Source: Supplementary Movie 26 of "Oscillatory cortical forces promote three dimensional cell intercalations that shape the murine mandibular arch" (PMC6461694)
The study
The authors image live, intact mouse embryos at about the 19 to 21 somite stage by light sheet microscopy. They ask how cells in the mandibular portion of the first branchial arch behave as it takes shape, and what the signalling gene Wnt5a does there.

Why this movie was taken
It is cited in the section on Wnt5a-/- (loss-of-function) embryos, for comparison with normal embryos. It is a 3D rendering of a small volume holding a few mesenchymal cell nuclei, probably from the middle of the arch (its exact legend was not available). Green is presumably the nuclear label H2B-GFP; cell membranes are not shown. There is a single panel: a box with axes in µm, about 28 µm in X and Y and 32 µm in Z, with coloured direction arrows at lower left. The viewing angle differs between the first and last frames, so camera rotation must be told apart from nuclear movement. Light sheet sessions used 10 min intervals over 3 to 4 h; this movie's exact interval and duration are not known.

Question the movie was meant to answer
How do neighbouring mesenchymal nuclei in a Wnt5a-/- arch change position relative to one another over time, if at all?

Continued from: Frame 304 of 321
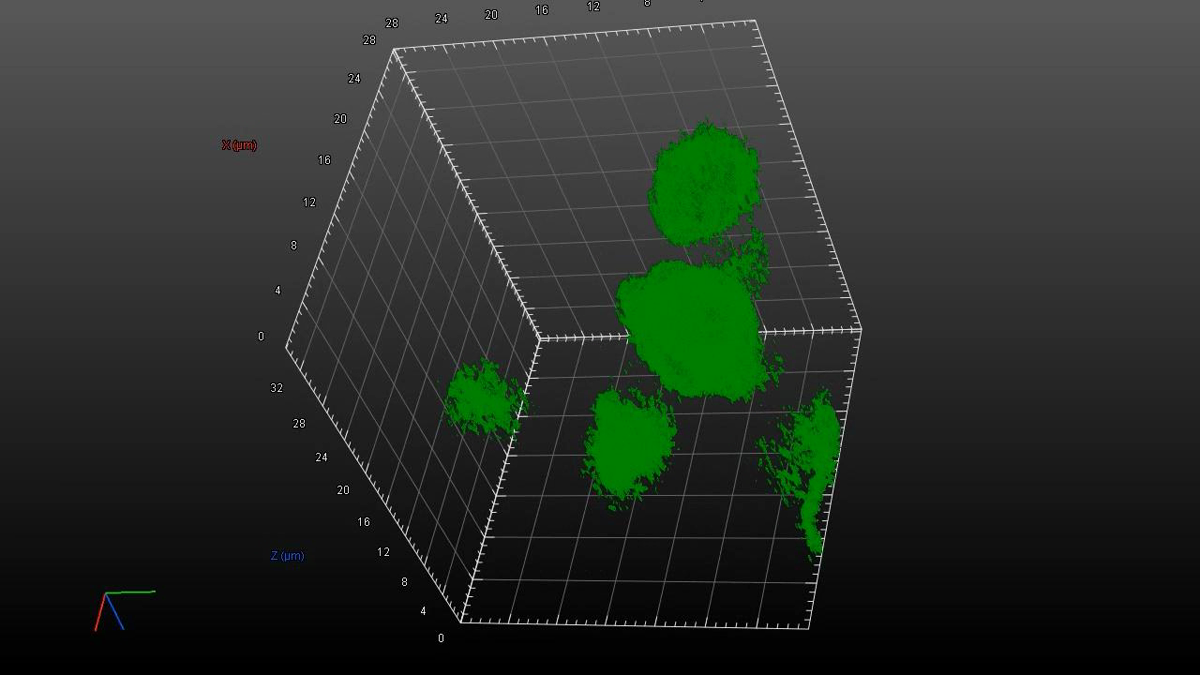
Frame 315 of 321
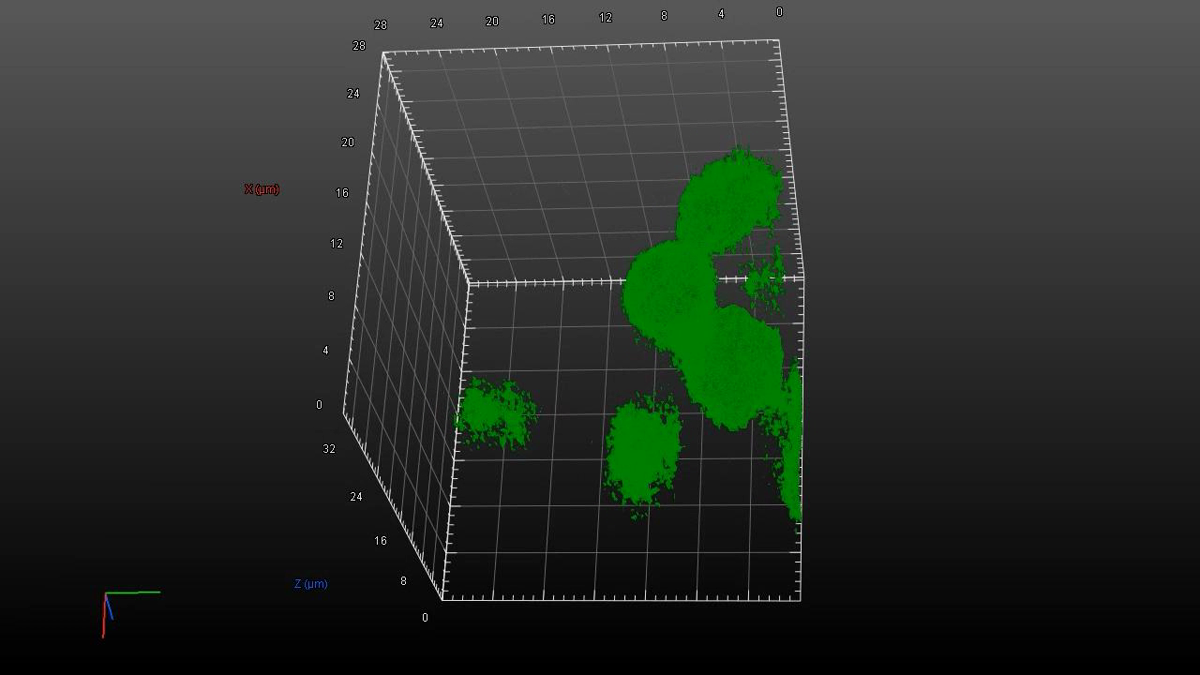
The Wnt5a-/- nuclei still show no movement of their own: the clock remains absent and the box keeps swinging back toward its orientation during the live sequence, so this is probably the same late time point. The broad outline shared by the rounded and central nuclei lengthens, gains a waist and resolves into two lobes as they cross back over. Seen live, this could pass for a nucleus dividing, but both bodies were already distinct and the change follows the tilt.

The cap comes to touch the rounded nucleus in view, making a chain of three. The dark gap between them at the start of this interval shows that the cap and rounded nucleus are separate in depth, so the chain is not evidence of cells aligning or adhering. Across the turn, the cap's nearer neighbour is the central nucleus, about 12 µm away centre to centre, although here the rounded one seems to sit between them. The clipped low-X remnant narrows from a ragged sheet to a strip as the low-Y face turns edge-on, again fitting cut nuclei. The rough nucleus stays isolated and compact.

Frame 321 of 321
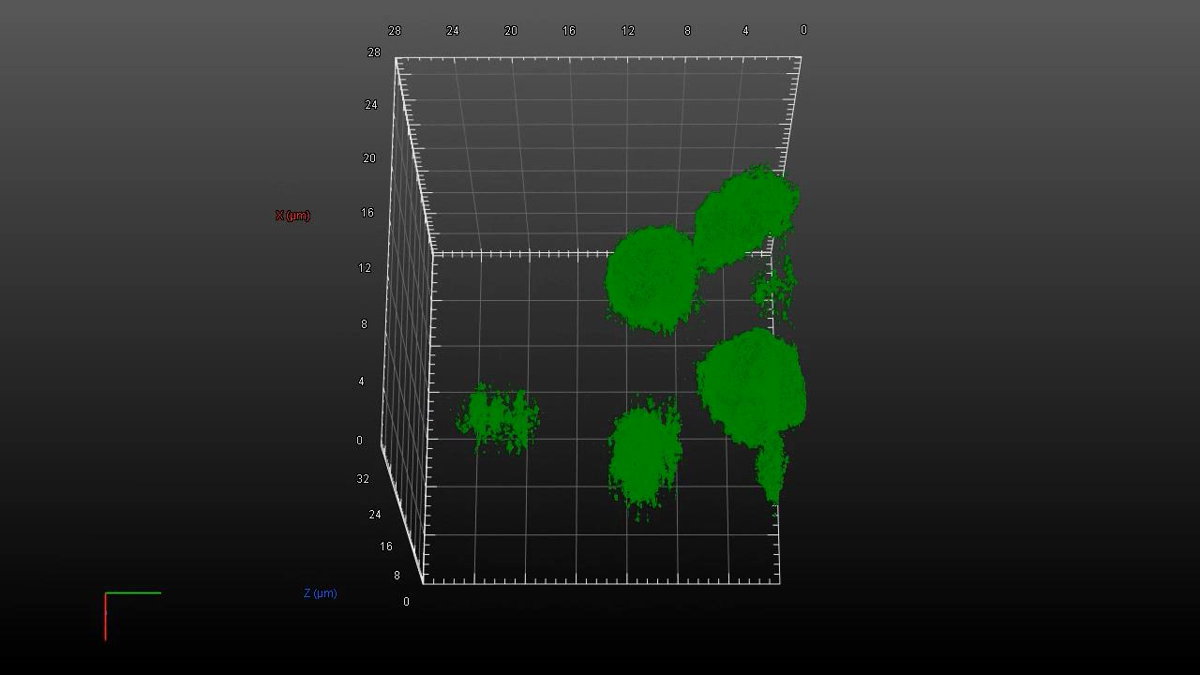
The Wnt5a-/- nuclei show no movement of their own as the view returns close to its live-sequence angle. The chain of three breaks up: the rounded and central nuclei separate smoothly with the tilt, leaving a clear gap in view of roughly 3 µm, while the cap narrows to bare contact with the rounded nucleus. This is not a division finishing, and the gap is mostly a matter of viewpoint, since the turn has shown these two about 20 µm apart in depth.

Taken together, 90 minutes of live imaging, by the clock, showed mutant mesenchymal nuclei drifting as a group by about 10 µm: about 9 µm toward low Y, 3 toward low X and 4 toward low Z. Comparing the opening and closing turns, the rounded, central and cap nuclei keep their mutual distances to within about 1 µm, and much of their uneven drift fits a tilt of the group by about 9°. Only the rough nucleus moved away from the others, by about 2 µm. I saw no nucleus insert between others and no exchange of neighbours, so intercalation was not evident here. Four trackable nuclei, some clipped, cannot show that loss of Wnt5a is the cause; that needs matched normal embryos and tracking of more cells with labelled membranes.

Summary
Mesenchymal cells in the mandibular arch form a loose three-dimensional tissue, which can be shaped by growth, division or neighbour exchange. H2B-GFP presumably marks their nuclei; membranes and matrix are unseen. Of the 321 frames, only frames 61 to 241 show live behaviour (19 time points, 0 to 90 minutes by the clock, one every 5 minutes). Legends of related movies give 10 minute intervals, so rates are less certain than distances. The opening and closing turns each fit one time point.

During the live part, the Wnt5a-/- nuclei drifted together by about 10 µm: about 9 µm toward low Y, 3 toward low X and 4 toward low Z. One entered at high Y, and the cap and lobe came further in through the high-Z face, while others were cut at the low-Y face, as expected of passage through a fixed window. Arch growth, embryo movement or imperfect registration could all cause this. Nuclei near the high-Z face moved about 3 µm farther toward low Y than deeper ones, so gaps seemed to open in the fixed view between bodies that were never close. I saw no division or clear apoptosis.

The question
The movie answers this partly: neighbouring nuclei kept their places. Comparing positions in the opening and closing turns, the rounded, central and cap nuclei kept their mutual distances to within about 1 µm, while the rough nucleus moved about 2 µm away from the other three. No neighbours were exchanged. The gap beside the central nucleus in frames 191 to 241 is not counter-evidence, because it separates nuclei about 20 µm apart in depth; frames 275 to 284 show this from the side. Frames 41 and 266, from similar angles before and after, show the same arrangement of cap, central, rounded and rough nuclei. In a comparable small volume of a normal arch (Supplementary Movie 14), one nucleus appears to close a gap of several micrometres and overlap a pair below it, but that live part is a single fixed view and carries the same depth problem. So few nuclei, without membranes, cannot show that losing Wnt5a prevents intercalation.

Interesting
First, the uneven drift is largely accounted for by a tilt of the whole group of about 9°. I am fairly confident that relative positions changed little, but less sure of tilt over shear between layers, because some nuclei were clipped. Tracking many nuclei in three dimensions, after subtracting embryo rotation as well as translation, would separate the two.

Second, the rough nucleus is the only candidate for individual movement: its distance from the central nucleus grew from about 12 to 14 µm. The change is small and close to the measurement's limit, so my confidence that the cell itself moved is low. Membrane labels and matched normal embryos would tell whether it lost a contact.

Third, the nucleus that entered at high Y was compact at 45 minutes but patchy by 75 to 90, while some neighbours stayed solid. Faint signal near the rendering threshold is likeliest; a chromatin change or early cell death is possible. My confidence in a biological cause is low. Raw intensities, a second nuclear marker and a caspase reporter could separate these.

